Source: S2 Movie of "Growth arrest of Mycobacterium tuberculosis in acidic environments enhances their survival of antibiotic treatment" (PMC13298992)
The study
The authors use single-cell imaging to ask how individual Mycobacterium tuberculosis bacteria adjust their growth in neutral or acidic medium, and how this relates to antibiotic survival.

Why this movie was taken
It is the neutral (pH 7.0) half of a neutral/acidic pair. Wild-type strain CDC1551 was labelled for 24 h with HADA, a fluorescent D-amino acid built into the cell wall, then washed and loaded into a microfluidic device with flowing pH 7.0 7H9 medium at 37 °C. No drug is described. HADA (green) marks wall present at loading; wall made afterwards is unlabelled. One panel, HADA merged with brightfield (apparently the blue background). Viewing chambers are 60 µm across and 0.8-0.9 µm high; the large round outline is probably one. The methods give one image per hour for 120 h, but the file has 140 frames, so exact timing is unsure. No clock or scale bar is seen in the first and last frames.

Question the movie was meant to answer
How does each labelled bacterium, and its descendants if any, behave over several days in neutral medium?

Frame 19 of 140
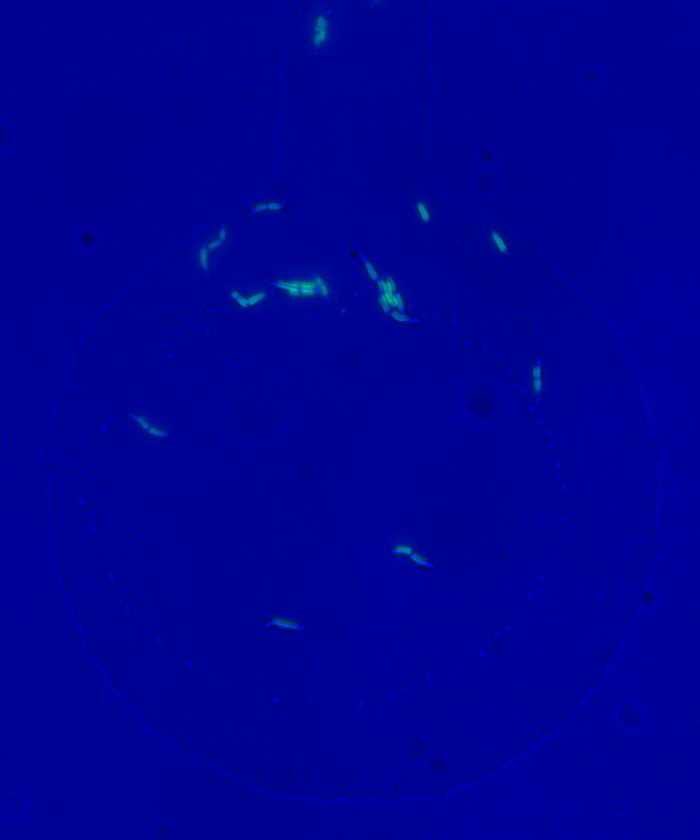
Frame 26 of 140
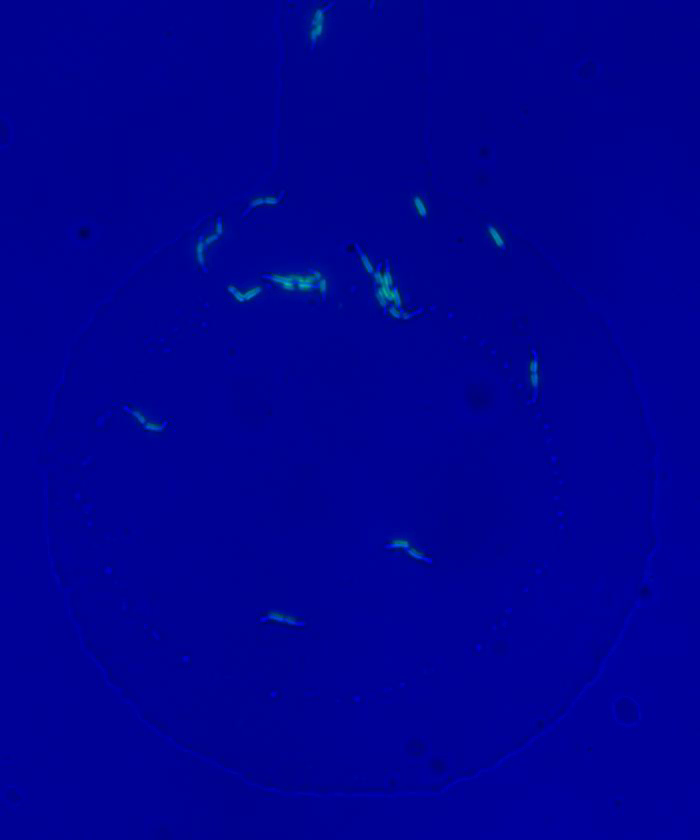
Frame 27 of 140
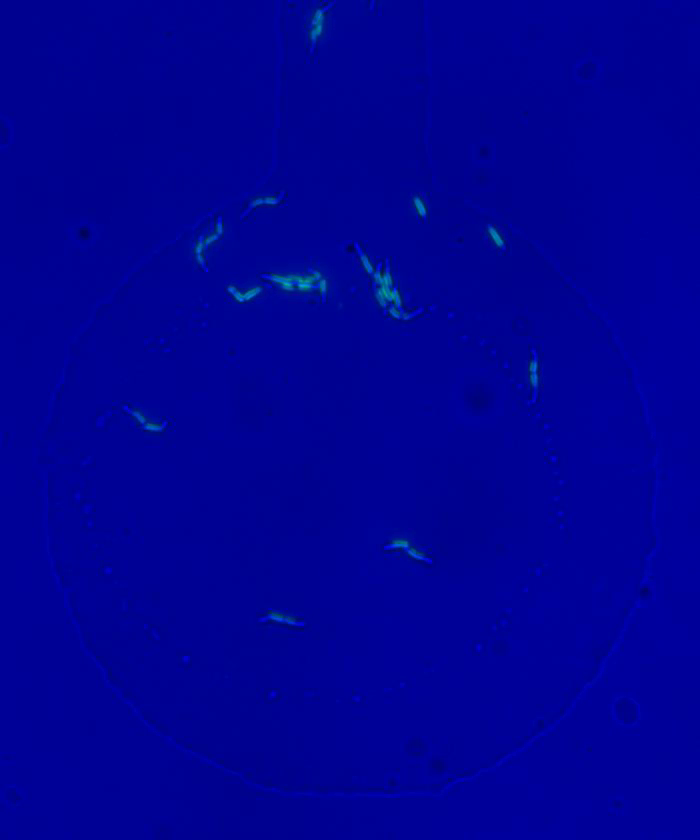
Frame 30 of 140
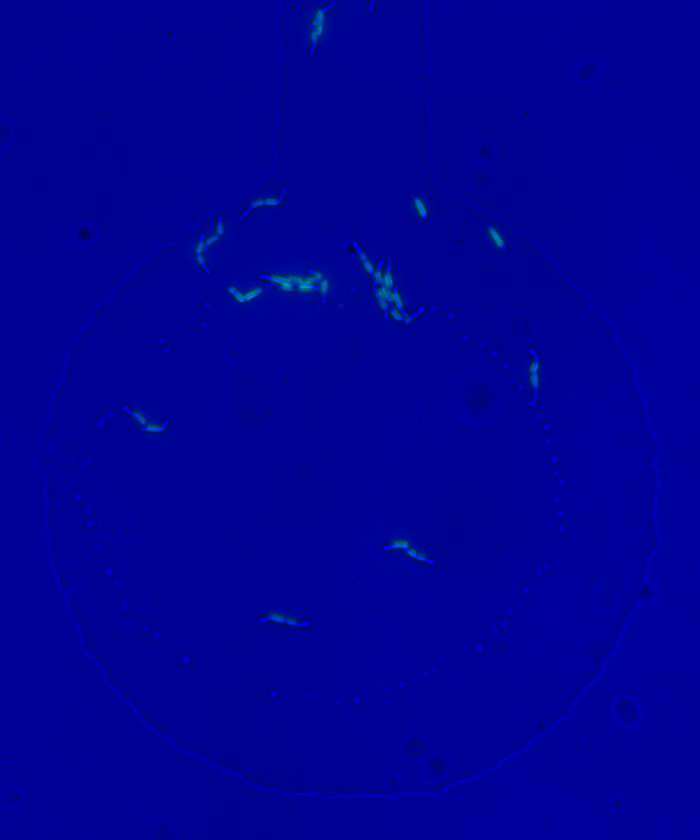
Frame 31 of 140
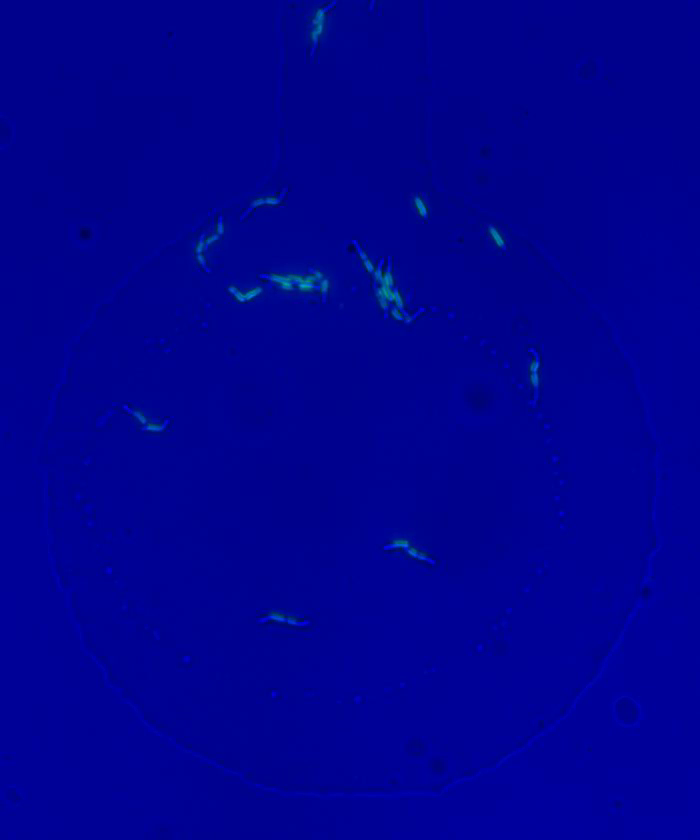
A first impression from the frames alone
A cell seems to complete a division soon after loading, then its daughters barely grow. Seen: this cell is a nearly straight labelled rod in frames 1 and 4 and a V by frame 8. It keeps HADA almost to both ends for as long as it can be followed, while adjacent cells add long unlabelled tips. Known: a V-bend in mycobacteria often marks rupture of the outer wall at a septum. Inference: the cell may have carried a septum from before loading and separated without resuming elongation, so division and polar growth would be uncoupled. It also forms a third nongrowing class: cells that divide but do not elongate, unlike the inlet rods, which do neither. Daughters like these could be a small-cell source of drug-tolerant survivors, but that is speculation. No drug was used.

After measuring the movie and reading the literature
Non-growing tuberculosis bacterium folds sharply, then stays put
One tuberculosis bacterium folds abruptly in the way these cells do when they split and then does not lengthen for about four days while most neighbours grow; one cell in the acidic-medium movie does the same, but neither is proven to have divided or to be alive.

Limits first. Whether this cell divided cannot be tested here: there is no septum, membrane or viability marker, and the label profile shows no band or gap at the future hinge.

What is seen. M. tuberculosis grows at its poles, so growth after labelling appears as unlabelled tips. In S2, 1 of 7 measured founders is a nearly straight rod that folds to about 123 degrees between frames 7 and 8 and then shows no tip growth. Its label path is 33-34 px before and about 36-40 px after, without trend to frame 116. Brightfield length is 38-41 px at nearly all sampled frames from 8 to 80. Four growers enlarge two- to over three-fold by frame 84. Two inlet rods neither grow visibly nor fold, though their footprint drifts upwards 36-54%, which is the noise of that measure.

Repeat. In S3 one curved rod reverses its bow from +2.1 to -3.9 px between frames 8 and 9 and stays kinked, with constant label and brightfield length. Angle alone separates it poorly, and a rolled curved rod is not excluded. Across both movies, 2 of 5 clear nongrowing founders fold. One other S3 founder snaps and then grows.

Interpretation. The fold resembles V-snapping, a known mechanical rupture after septation. The arrest greatly exceeds the published new-pole lag of about 6 h in Mtb. A cell that was septated before loading, then snapped while arrested, fits best. A fact that tempers this is timing: three folds in two fields, which share similar stage drift, fall between frames 7 and 9, and another S3 cell is gone by frame 9. A common disturbance may have triggered the rupture. A dead septated cell could snap too. The V's label ends at 0.59 of its frame 8 value, second lowest of seven cells (range 0.58-1.04), so label loss neither proves nor excludes damage.

So the observation holds. "Growth and division uncoupled" is supported only as possible residual cytokinesis. A third class, and drug survival, are not supported by two cells.

Against print. The paper reports 6% nongrowing cells at pH 7.0 and shows a zero-growth peak in both media, with classes based on elongation. I found no mention of division in that group. Starved M. smegmatis is known to septate, divide and rest. What remains is a small case, useful chiefly as a caution: elongation-only scoring may count one arrested founder as two. The deposited tracks, a septum marker and a viability reporter would settle it.

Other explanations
1. A mechanical jolt snapped septated cells, living or dead (compatible with the best explanation as trigger; about 40% that a jolt contributed). For: the clustered timing above. Against: drift-corrected S2 neighbours do not move at frames 7-8; no pressure record. 2. Buckling or breakage of a dead or dying cell without division (about 20%). For: permanent arrest, no viability marker. Against: shape persists about 100 frames; label loss lies within the range of other cells, although at its low end. 3. Two already separate end-to-end cells rotated (about 12%). For: no septum marker; a dim gap sits near the left tip from frame 1. Against: that gap is not at the hinge. 4. Two cells side by side at first (about 3%). Against: area 240-248 px2 before, 260-269 after. 5. S3 cell only: a curved rod rolled about its long axis, which would also reverse the bow. Against: it becomes a sharp kink, bow magnitude doubles and stays. Not excluded. 6. Artefact (about 2-5%): seen in both channels after drift correction, with growing controls detected. 7. A third nongrowing class: not supported; two cells in two media cannot define one.

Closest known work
PMC13298992 (source, opened): nongrowing cells at pH 7.0 and 5.9; no description found of folding or division in them. PMC4909757 (opened, passages): nearest idea; starved M. smegmatis septates, divides and becomes small drug-tolerant resting cells. Differs: starvation, M. smegmatis for the single-cell work. PMC4999543 (opened, passages): fast V-snapping after septation in M. smegmatis; no arrest. PMC6978421 (opened, passages): new-pole lag 6.2 +/- 2.2 h in Mtb; pole take-off and division independent. Left as new: two Mtb cells, one per medium, that fold like a division and then stay arrested for the movie under flowing medium. PMC3438161 and PMC5506092 seen in search only.

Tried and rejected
Control rows of a check: wrong seeds, replaced by checks. Septal band or gap at the hinge before the fold: not found. Fast label loss in the V: a check gave 0.35, but the crop was wrong; a check gives 0.59, low but in range. My first draft said several S3 founders snap then grow; recounting frame by frame supports one, and the second 'V' was the same cell seen in two windows. The S3 short cell at (193,551) was dropped from the nongrowing count: its brightfield length reads 16 then 20-41 px. Drug tolerance: untestable here.

